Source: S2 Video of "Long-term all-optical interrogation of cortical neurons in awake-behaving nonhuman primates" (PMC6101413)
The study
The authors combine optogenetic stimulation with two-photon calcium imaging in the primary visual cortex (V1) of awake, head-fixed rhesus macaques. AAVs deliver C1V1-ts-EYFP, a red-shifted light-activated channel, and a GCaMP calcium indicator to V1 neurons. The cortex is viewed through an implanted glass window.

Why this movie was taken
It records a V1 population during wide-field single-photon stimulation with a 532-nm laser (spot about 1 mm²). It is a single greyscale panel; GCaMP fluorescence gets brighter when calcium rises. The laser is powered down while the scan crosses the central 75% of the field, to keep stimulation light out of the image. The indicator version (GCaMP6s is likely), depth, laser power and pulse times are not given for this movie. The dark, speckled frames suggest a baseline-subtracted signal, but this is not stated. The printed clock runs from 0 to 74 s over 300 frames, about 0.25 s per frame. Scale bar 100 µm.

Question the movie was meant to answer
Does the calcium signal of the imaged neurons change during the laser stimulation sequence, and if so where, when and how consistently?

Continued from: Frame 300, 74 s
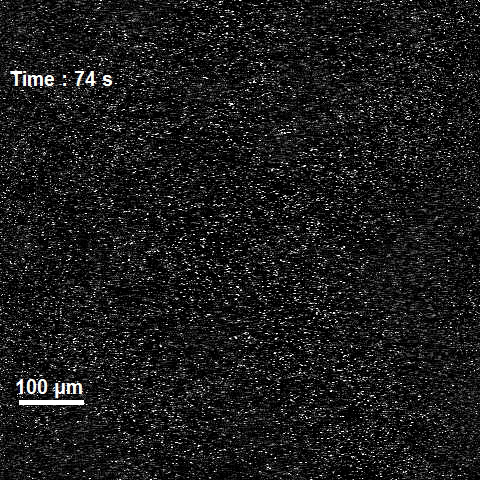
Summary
In this patch of macaque V1, 532-nm light should open C1V1 and depolarize the neurons that express it. Spiking, direct or synaptic, then lets calcium into somata, where GCaMP reports it. The population starts without detectable coordinated activity (0 s). Six pulses of about 1.5–1.75 s follow, roughly every 12.4 s, beginning near clock 4, 18, 30, 42, 54 and 66 s. Each recruits the same three bright neurons: the lower-left cell leads, the cell left of centre reaches half its peak about 0.2 s later, and the upper-left cell is weaker. Dimmer cells right of centre respond every time too. After the light, the two brightest somata fall to half in about 2–2.5 s and the dimmer ones in 1–1.5 s, probably as calcium is cleared and GCaMP unloads. No visible rebound or spreading activity develops. The two brightest cells do not fatigue, but the upper-left cell's response shrinks by about a third over the six pulses. One neighbour fires without laser light before the first, third and fourth pulses and at 72 s.

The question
Yes: calcium rises at a reproducible set of sites, from about 0.25–0.5 s after light onset. Three somata respond strongly in six of six trials, and about a dozen weaker sites also follow every pulse. Averaging the pulses reveals about 40 compact sites, even in light-off frames alone, where matched rest periods show none; some may be processes rather than somata. The 54 s frame shows light before somatic responses; 56 s shows the recruited cells; 20 s shows the main three still bright after the light, which excludes laser leakage as their source. The movie answers where, when and how consistently for these cells, but noise hides small responses in single frames. It cannot separate direct C1V1 drive from synaptic or visual responses to scattered light. In another macaque V1 study, stimulation light covering a GCaMP-only site evoked little or no response there (PMC8765749), which favours an opsin-dependent cause.

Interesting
1. A neuron about 75 µm from the cell left of centre fires without light but never consistently follows it. It also dims after pulses, clearly so after the second, third and fifth, unlike any other clear soma. Inhibition would fit, but its irregular firing before pulses makes some fall afterwards expected. Compare EYFP expression with responses, and record its spikes during pulses.

2. The upper-left cell weakens while its neighbours hold steady, so bleaching or drift across the field is unlikely. C1V1 desensitization or changing synaptic drive could explain it. Six pulses make this moderately certain. Vary the interval between pulses and test recovery, with glutamatergic transmission intact and blocked.

3. Central haze builds through each pulse and falls to half about 0.75 s afterwards, with no step when the laser stops, so it is mostly not leakage. Its pattern resembles grating-evoked activity in the companion movie of the same field, as labelled neuropil would, although shared expression and vessel shadows contribute. Recruitment may thus be wider than the visible somata. Image several depths, use soma-targeted GCaMP, and include C1V1-negative cortex and light-shielded eyes as controls.

